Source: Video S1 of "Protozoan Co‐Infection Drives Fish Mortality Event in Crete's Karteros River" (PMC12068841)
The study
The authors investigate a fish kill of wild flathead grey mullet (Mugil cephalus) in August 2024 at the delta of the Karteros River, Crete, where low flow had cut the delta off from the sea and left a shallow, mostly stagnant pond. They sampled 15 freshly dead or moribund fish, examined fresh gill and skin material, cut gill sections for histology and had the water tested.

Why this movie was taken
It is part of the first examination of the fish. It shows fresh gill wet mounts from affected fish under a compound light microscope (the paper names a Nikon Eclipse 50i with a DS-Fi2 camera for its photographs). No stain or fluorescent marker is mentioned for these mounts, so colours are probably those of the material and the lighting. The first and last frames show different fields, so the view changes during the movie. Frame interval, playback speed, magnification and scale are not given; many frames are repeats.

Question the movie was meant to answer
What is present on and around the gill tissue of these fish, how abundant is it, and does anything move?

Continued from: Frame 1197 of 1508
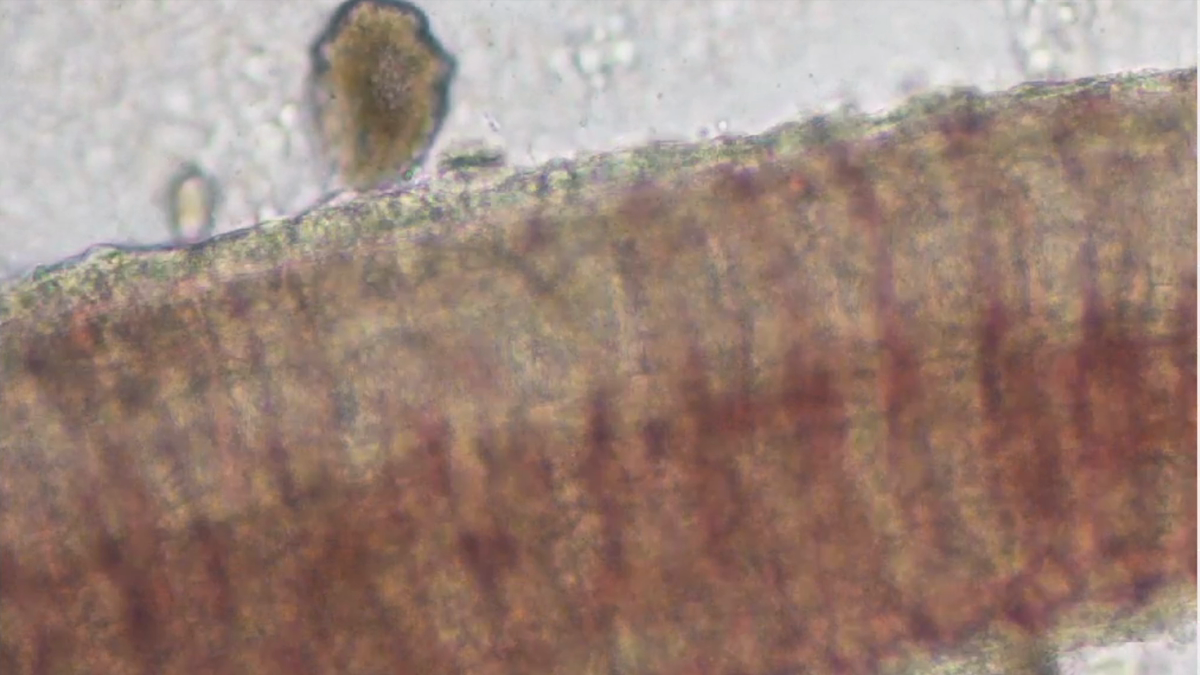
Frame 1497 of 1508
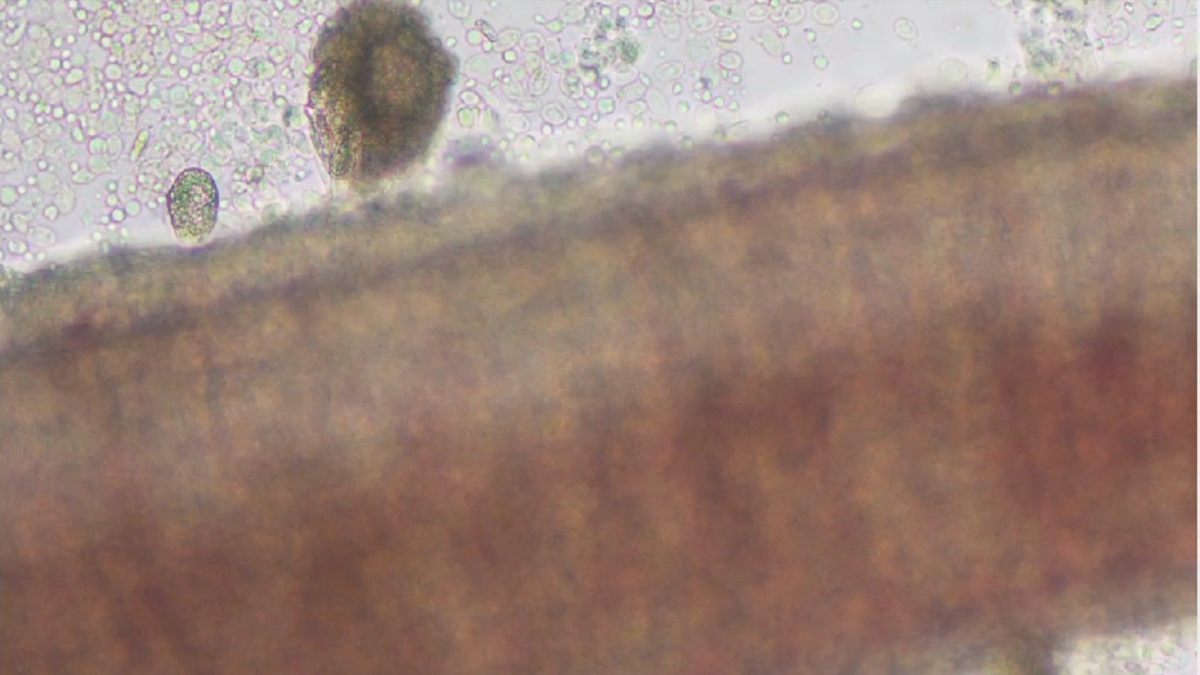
The large brown body looks more like a single living or recently living cell than packed detritus. As focus leaves the gill edge, its dense granular interior shows a rounded paler zone, possibly a nucleus, and its translucent tapered base shows fine lines converging on the tissue. These could belong to a holdfast, strengthening the *Amyloodinium* trophont guess, but could also be folds in the cell's covering; no distinct stalk or rhizoids can be traced into the epithelium.

The smaller oval proves to be a smooth-edged cell filled with fine, refractile granules, perhaps food or reserves; its pale centre was a focus effect. Correcting my last note, it is sharpest with the settled loose cells while the gill edge is blurred, so its attachment is uncertain. It could be a young trophont or another protist.

The domed neighbour still shimmers faintly at first, so it probably goes on beating before it blurs out. The fluid holds many small round and oval cells, probably blood and shed epithelial cells, plus a likely diatom. Neither the brown body nor the small oval moves. Loose cells beside the opposite edge jostle more than those elsewhere, perhaps stirred by something beating just out of view.

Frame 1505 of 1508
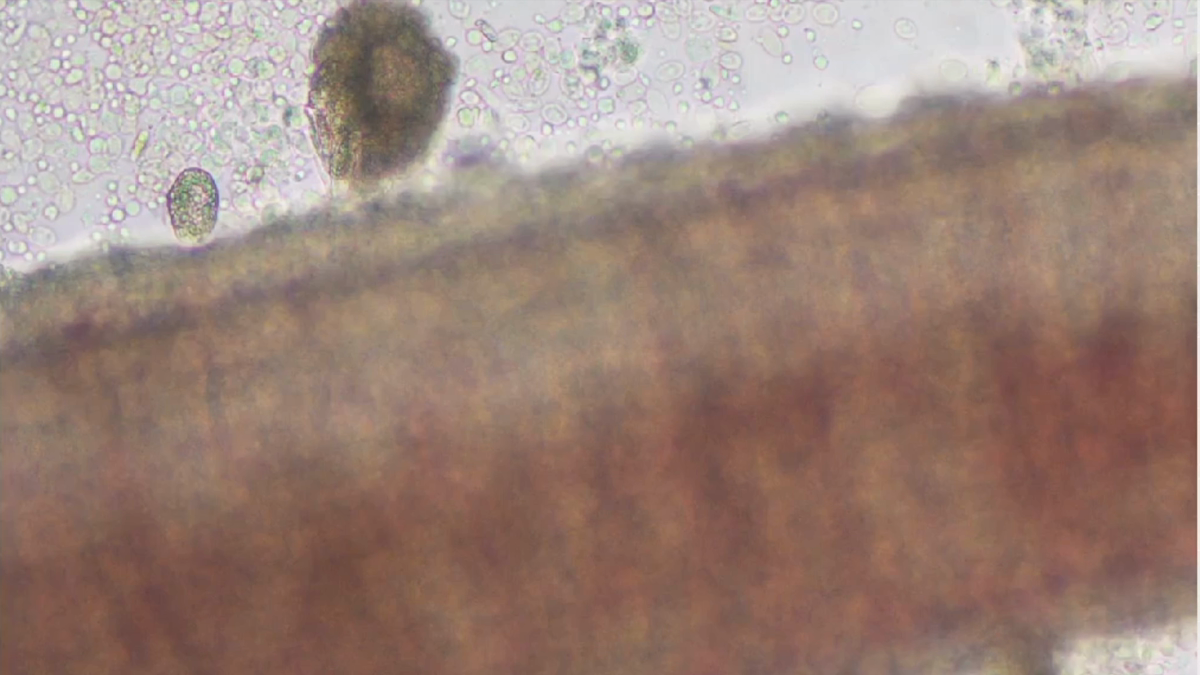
The gill and the occupants in focus did not visibly change. The large brown cell, the small granular oval and the loose cells around them keep their shapes and places, and the blood-filled areas stay fixed, as expected in excised tissue. The stillness would suit a sessile feeding stage, but so few frames cannot prove attachment. The domed cell is too blurred to judge.

The small oval does show that its granules thin out toward the end facing the gill, leaving a clearer cap there. The free brown cell seen earlier also had a clear zone at one pole, so the two may be the same organism at different sizes, as *Amyloodinium* trophonts would be. The blurred gill edge could also produce that pale cap.

Overall, this movie shows motionless large brown cells in both gill fields, and grooved, creased or domed cells in both that move in place without travelling. *Amyloodinium* and trichodinids remain my best guesses, since no rhizoids, denticles or cilia were resolved.

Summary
The mullet's gill exchanges gases, ions and ammonia across a thin lamellar epithelium, so occupants, mucus or thickening can impair it. These mounts sample excised tissue at several places and focal depths; they do not follow disease over time. Blood stays in fixed bands and streaks throughout, without visible flow.

Two kinds of large cell behave differently. Grooved, creased or domed cells, about three red-cell lengths across, move in place from the start (1–357): they change outline, and one opens and closes its rim over a vacuole that stays still. The same movement recurs in the cleft and at lamellar edges (373–537), at the tip again (545–649), on the second filament (649–977) and on the epithelium in the separate field (1029–1193). Brown granular ovoids, about six red-cell lengths long, lie against filaments, in the cleft or free (373–977) and meet both filament edges in the second field (993–1505); none moves. One angular brown body proved to be mineral-bearing detritus (969). Trichodinids and *Amyloodinium* trophonts remain my best guesses for the two.

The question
What is present: brown granular cells (373, 537, 649, 837, 1029, 1497) and grooved or domed cells (209, 357, 537, 649, 973, 1193), with microalgae, probable diatoms, loose blood and epithelial cells, and trapped detritus.

How abundant: about eight moving cells around one filament tip (545–649) and four brown cells around one filament after excluding the detritus. In sea bass, fewer than ten trophonts per filament counted as slight and more than fifty as very high [PMC8779349]; only parts of filaments are seen here, so no load per fish follows.

What moves: the grooved cells, clearly and repeatedly, by beating or turning without travelling, while neighbouring blood cells, algae and tissue stay put. No brown cell moves itself. Identity and attachment remain unproven, because no denticles, cilia or rhizoids are resolved.

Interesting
1. Movement alone separates the two occupants, in both fields: grooved cells change constantly while brown cells beside them stay rigid (376–535, 837, 1045–1186). That fits a ciliate that works its way over the surface and a sessile feeder. Confidence is high for the difference, moderate for the identities. Silver staining for denticles, high-speed video for cilia, iodine staining for starch and single-cell rDNA sequencing would test it.

2. Both types lie around the same filament and even side by side (537, 837, 1193), perhaps because confined fish in stagnant water favour both, or because damage by one helps the other. Poor water quality is known to let trichodinids multiply [PMC11505340]. Co-occurrence is well supported; interaction is a guess. Paired counts across fish and histology at each contact site could test it.

3. Brown bodies and a smaller granular oval with a clearer gill-facing end (1029, 1197, 1505) could be growth stages of one parasite, implying ongoing reinfection within the pond. Confidence is low, since the oval's attachment is uncertain. Measuring many cells and electron microscopy of the base would help.

4. Packed small cells, probable mucus and mineral-bearing detritus lie beside the filaments (373, 845, 969), perhaps further hindering water exchange. Confidence is low, because sampling and coverslip pressure could produce this. Mucin and nuclear staining, and gills fixed in place from affected and unaffected mullet, would help.

